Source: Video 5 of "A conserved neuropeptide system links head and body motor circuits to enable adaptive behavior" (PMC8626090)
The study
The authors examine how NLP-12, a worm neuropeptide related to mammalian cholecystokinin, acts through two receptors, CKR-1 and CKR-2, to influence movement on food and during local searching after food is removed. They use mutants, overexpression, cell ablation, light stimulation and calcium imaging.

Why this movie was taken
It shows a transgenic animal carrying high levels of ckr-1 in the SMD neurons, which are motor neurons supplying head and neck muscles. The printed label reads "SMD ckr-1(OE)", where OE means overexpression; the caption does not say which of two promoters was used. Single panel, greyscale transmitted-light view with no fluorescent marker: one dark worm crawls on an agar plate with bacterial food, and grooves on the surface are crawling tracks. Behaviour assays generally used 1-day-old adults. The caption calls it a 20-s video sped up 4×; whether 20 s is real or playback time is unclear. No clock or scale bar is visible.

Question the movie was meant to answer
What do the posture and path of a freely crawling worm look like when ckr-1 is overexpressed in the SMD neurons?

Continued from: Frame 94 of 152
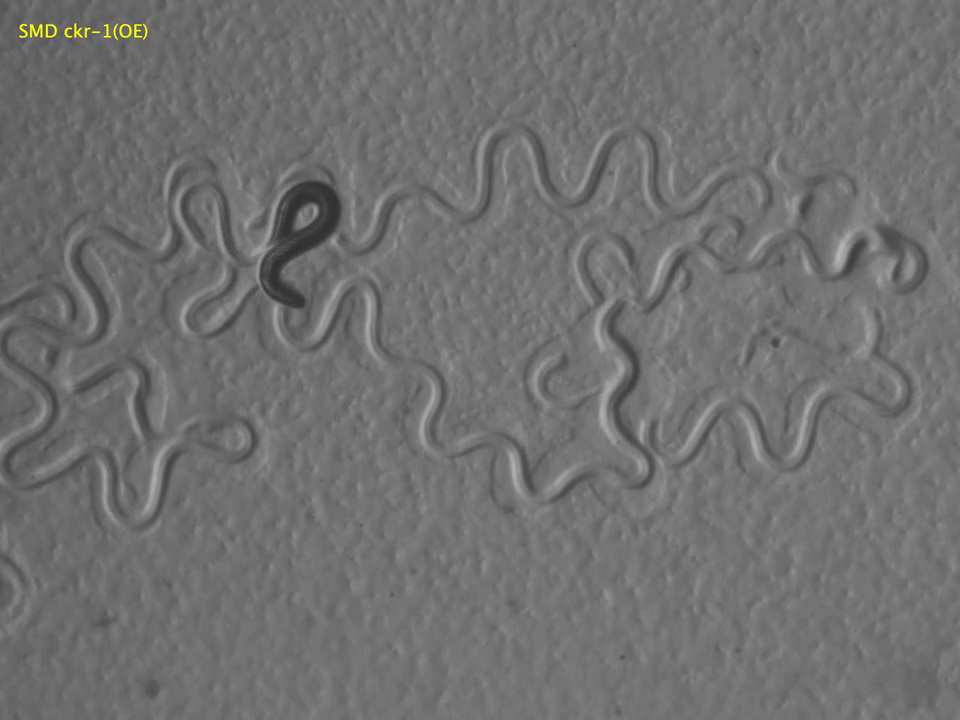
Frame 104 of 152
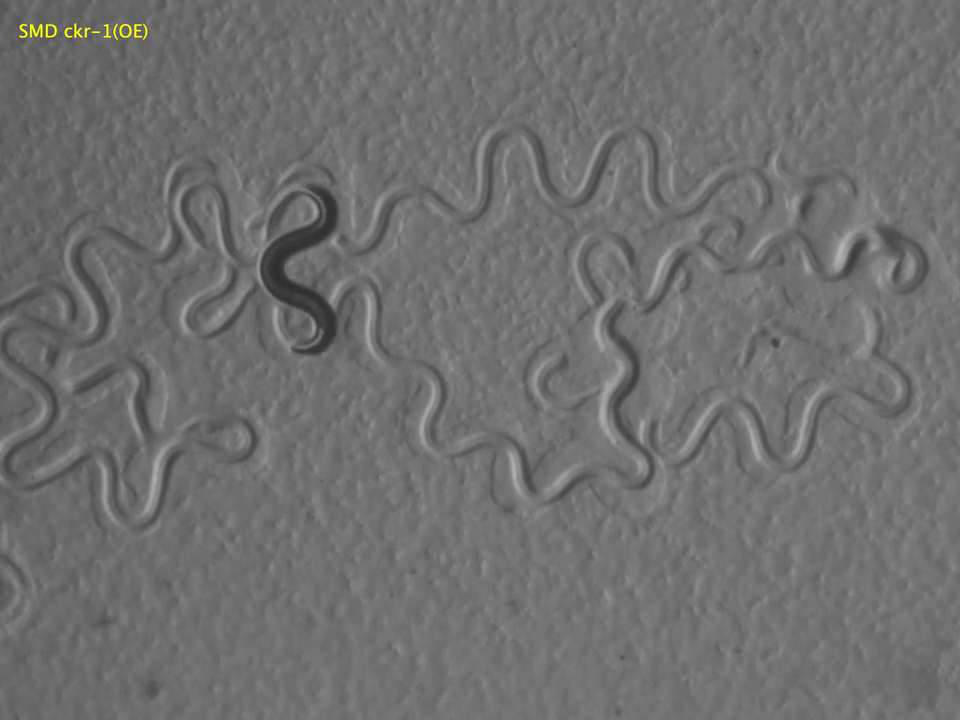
The worm opens its third loop and begins a tenth bend, still crawling forward. Neck muscle first carries the head outward in the ninth bend, which stays a broad, open curve; contraction then switches sides, and the nose turns over into a growing hook. By alternation this hook is on the side of all three loops, so it is a useful test of the suspected bias, but it has not closed.

The nose briefly straightens partway through and then curls in again more tightly, while the neck keeps its bend. The tip can therefore relax independently of the neck, perhaps through fast RMD activity superimposed on more sustained SMD output enhanced by CKR-1. The hook now lies along an old groove, so its wall may also be shaping the curl.

The tail has left the contact point and is being drawn over the loop's top, leaving an empty track. The trunk follows without a reversal, so coupling along the body remains intact after repeated extreme bends.

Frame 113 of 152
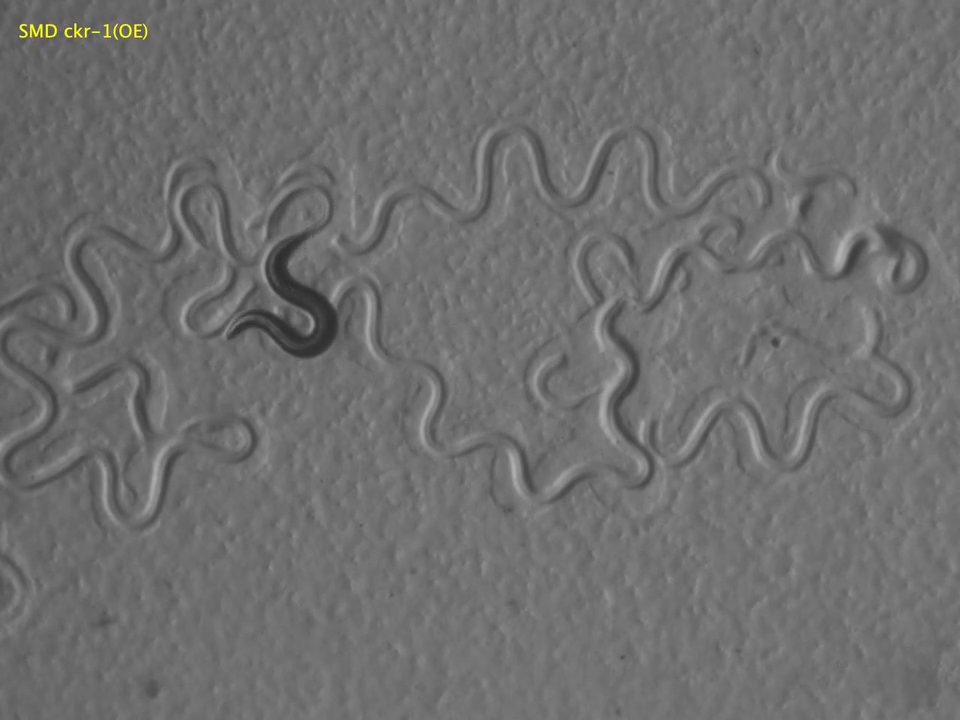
The worm completes its tenth bend as an open hairpin, then switches sides to begin an eleventh, still crawling forward. Neck muscle first keeps shortening until the nose points back alongside the neck. The nose then tips quickly outward and curls the opposite way, while the hairpin persists behind it in the neck. Opposing SMD drive, perhaps started at the tip by RMD, has probably taken over before the head could reach the trunk.

This bend is on the same side as all three loops, so looping there is not obligatory: I now favour a side-biased probability over a fixed alternation of loops and open bends. Extra CKR-1 could keep bend gain high while varying NLP-12 release or head-bend feedback determines when contraction ends. The nose crosses beyond the old groove during the switch, so its wall does not confine the head, though it may have shaped the curl.

The tail leaves the third loop as an empty track, showing that the trunk wave still converts these bends into forward thrust.

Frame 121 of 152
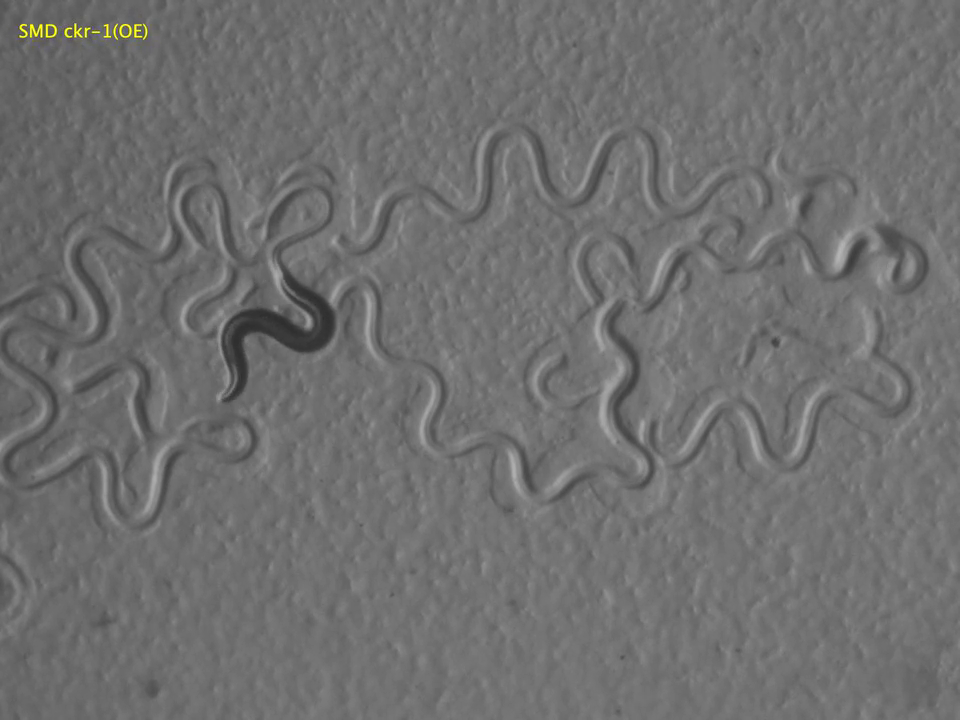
The worm carries its eleventh bend to an open arch and then begins a twelfth, still crawling forward. Neck muscle on the side opposite the loops first curls the nose over until it points partly back under the neck. The tip then unfolds and angles outward while the arch stays behind it in the neck. As in the earlier switches, the tip changes before the neck, which fits fast RMD input or early opposing SMD drive at the nose, with slower SMD-driven contraction holding the neck.

The contraction ends well short of a loop, so bends on this side again stay open, supporting a side-biased chance of looping. The switch happens on unmarked food, before the nose reaches the next old groove, so an internal or proprioceptive limit probably sets it. By alternation, the new bend lies on the loop side, but it is too shallow to predict a loop.

The tail follows the trunk toward the previous hairpin, which stays nearly fixed on the agar, so propulsion remains orderly.

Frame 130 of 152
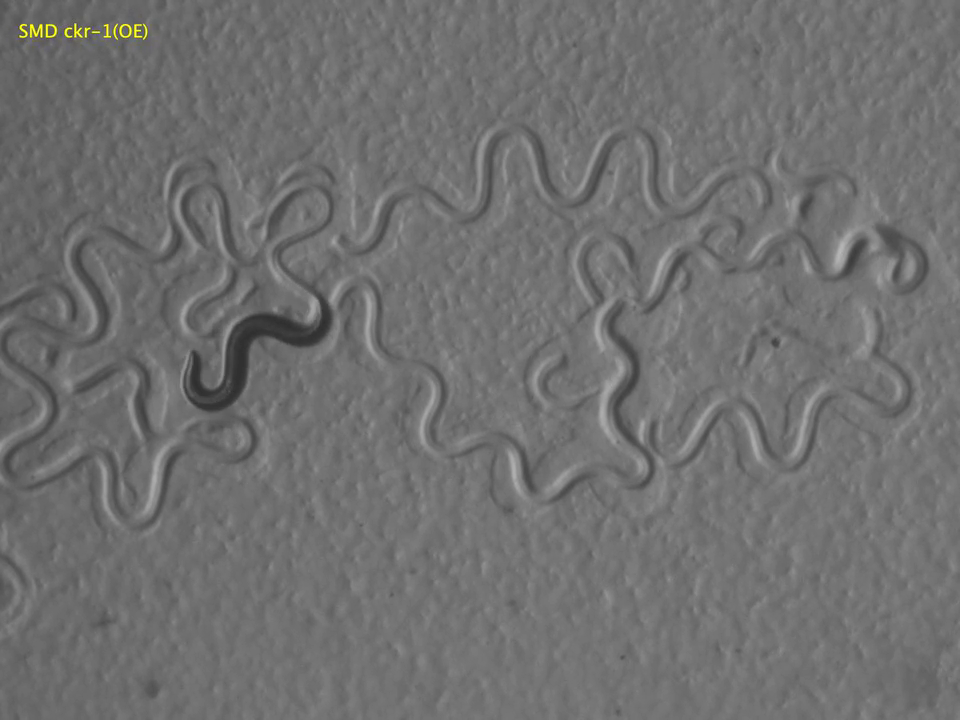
The worm builds its twelfth bend into a deep J-shaped hook while still crawling forward. Neck muscle on the newly active side first swings the nose outward, then keeps shortening as the head advances, until the nose has turned about 180° and points back alongside the neck. The curve spreads from the tip into the neck, as expected if an early RMD or SMD command at the nose is followed by sustained SMD drive, probably strengthened by extra CKR-1.

This bend is on the loop side, and it forms on unmarked food, passing beside an old looped groove without entering it. Groove walls therefore are not needed for a curl this deep, which was a caution for the tenth bend. A gap still separates the head from the neck, so the hook could close or switch sides.

The eleventh arch passes into the trunk nearly fixed on the agar, and the tail reaches the tenth hairpin, so body coupling still turns deep head bends into thrust.

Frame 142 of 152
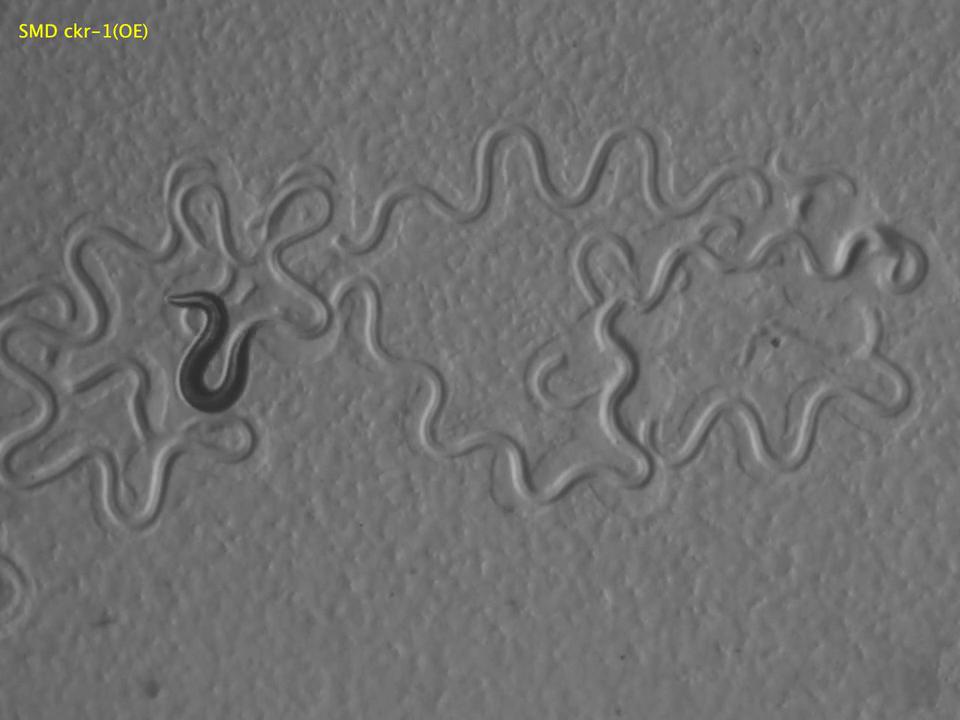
The worm takes its twelfth bend to the brink of a loop, then switches neck-muscle contraction to the opposite side while still crawling forward. The neck first keeps shortening as the head advances, narrowing the hook into a teardrop with the nose beside the trunk. A thin strip of agar stays visible between nose and trunk throughout, so touch against the body probably did not trigger the switch. The nose then tips away and, within a few frames, turns outward into a sharp thirteenth bend, while the deep twelfth persists behind it.

This near-closure is intermediate between the earlier loops and the open tenth bend, so loops may be one end of a graded range of bend depths rather than a separate turning program. The contraction lasted about 17 frames, longer than in the loop-forming bends, so duration alone does not decide whether a loop closes; how tightly the head curls also matters. Extra CKR-1 could prolong SMD drive on this side without always making it strong enough for closure.

The nose again tips first, fitting early RMD or opposing SMD drive. The tail leaves the tenth hairpin along its track, and the head re-enters grooved food, keeping the path local.

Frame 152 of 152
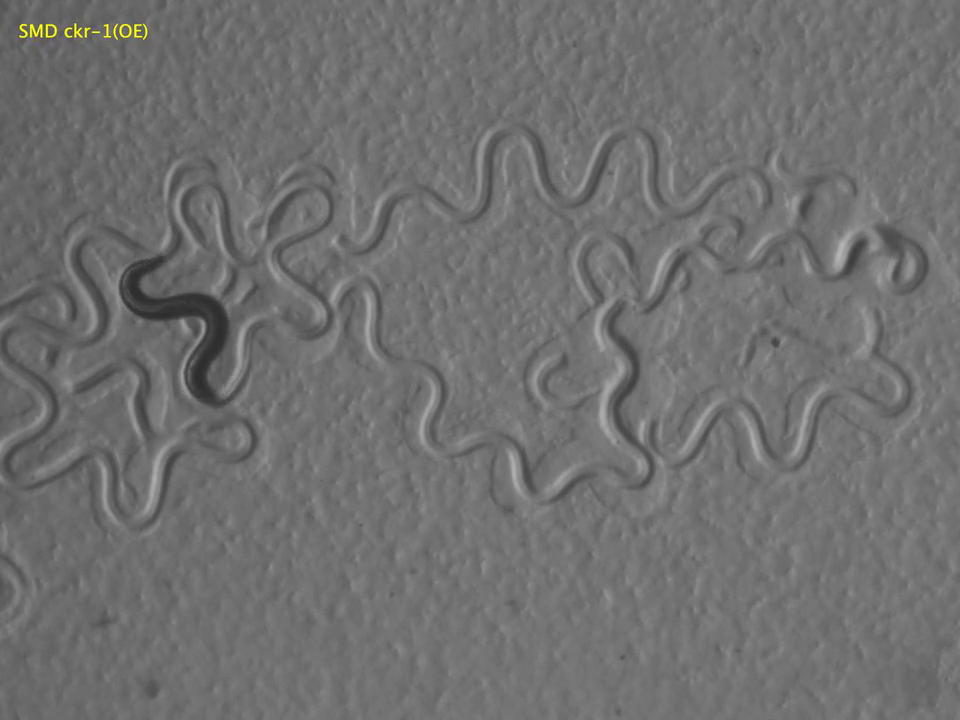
The worm ends its open thirteenth bend and curls into a fourteenth, still crawling forward. The nose at first dips slightly further into the thirteenth, then tips the other way; within a few frames neck muscle on the loop side turns it back over the neck in a hook. The tip again leads the neck, fitting an RMD or early SMD command followed by sustained SMD drive. The curl starts on unmarked food, before the nose reaches an old groove, so its wall did not start it. The movie ends before this hook closes or switches.

The thirteenth bend stays roughly fixed on the agar, and the tail is drawn down to the base of the twelfth, leaving its arm empty. Across the movie, head bending is deep and sometimes runs into loops on one side, yet alternation and forward thrust persist. The rhythm is not symmetrical: completed bends on the loop side held for about 11-17 frames, those on the other side for about 8-12. That fits extra CKR-1 raising SMD gain and prolonging its output more on one side, but one worm cannot prove it.

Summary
The worm crawls by passing dorsoventral bends from head to tail. In other work, SMD neurons drive head and neck muscles and promote head-bend amplitude (PMC4854516), and NLP-12 comes largely from the stretch-sensitive DVA neuron. Extra CKR-1 should sensitise SMD to NLP-12.

Times are frame numbers because the real time scale is unclear. The worm moved forward throughout, with no reversal seen. Its first three bends were deep, alternating and open (1-28). The fourth tightened from a hook (35) until the head met its own trunk and slid along it (42). Bends six (62) and eight (about 86) also closed into loops on that side, with open bends between them (53, 74). The tenth stayed an open hairpin (104-113), and the twelfth nearly closed before switching (130-142). A fourteenth hook was forming at the end (152). Each bend stayed nearly fixed on the agar while the trunk slid through, so extreme head bending still became orderly thrust. The path stayed local.

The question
The movie answers the descriptive question clearly for one animal, but the causal question only partly. The worm bends its head and neck deeply to both sides, often hooking the nose back toward its body (35, 74, 113, 130). It sometimes curls into closed loops (42, 62, 86), and its trunk carries steep waves. Its path is convoluted, repeatedly crosses old tracks and ends only about 0.8 body length from its start. Older grooves contain similar steep waves and loops, but their maker was not seen.

Other movies of the paper give a comparison. A wild-type worm on food (Video 9) bent its front quarter through about 45-85° per swing and made no loop, whereas here open bends reached roughly 75-120°. Both switched sides about every 10-12 frames, so bending became deeper with little change in cadence. The ckr-1 overexpressor in Video 4 and the worm with light-stimulated SMD in Video 6 also bent deeply and looped or coiled. This fits extra CKR-1 raising SMD output while sparing alternation and forward propulsion. With single animals and no SMD activity recording here, the movie cannot prove that.

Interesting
1. All three loops and the near-loop fell on one side (42, 62, 86, 136), and completed bends on that side held longer (about 11-17 frames) than the opposite ones (about 8-12). Extra CKR-1 may amplify an existing dorsoventral asymmetry: in other work, SMD is linked to deep-turn amplitude and RIV to ventral bias (PMC5030097), and light-activating dorsal and ventral SMD together, with some other neurons, gave ventral circling (PMC6010301). Confidence: moderate for the bias in this worm, low for the cause. Test: score turns by vulval side in many animals, then silence SMDV, SMDD or RIV.

2. Loops began during forward crawling, and bends ranged from open through near-closed to closed (113, 136, 86). Loops may be the deep end of ordinary head swings rather than a separate, reversal-linked turning program. Duration alone does not decide closure, since the twelfth bend held longest yet stayed open; two loops closed after the nose eased and curled again (56-62, 80-86). Confidence: moderate. Test: compare bend-depth distributions with controls and nlp-12 mutants, while imaging SMD calcium.

3. The nose often switched side before the neck (110-121, 137-142, 147-152). Fast RMD input may lead while SMD holds the neck bend, although the leading tip could simply begin the normal wave. Confidence: fairly high for the sequence, low for the cells. Test: ablate RMD, or image RMD and SMD together.

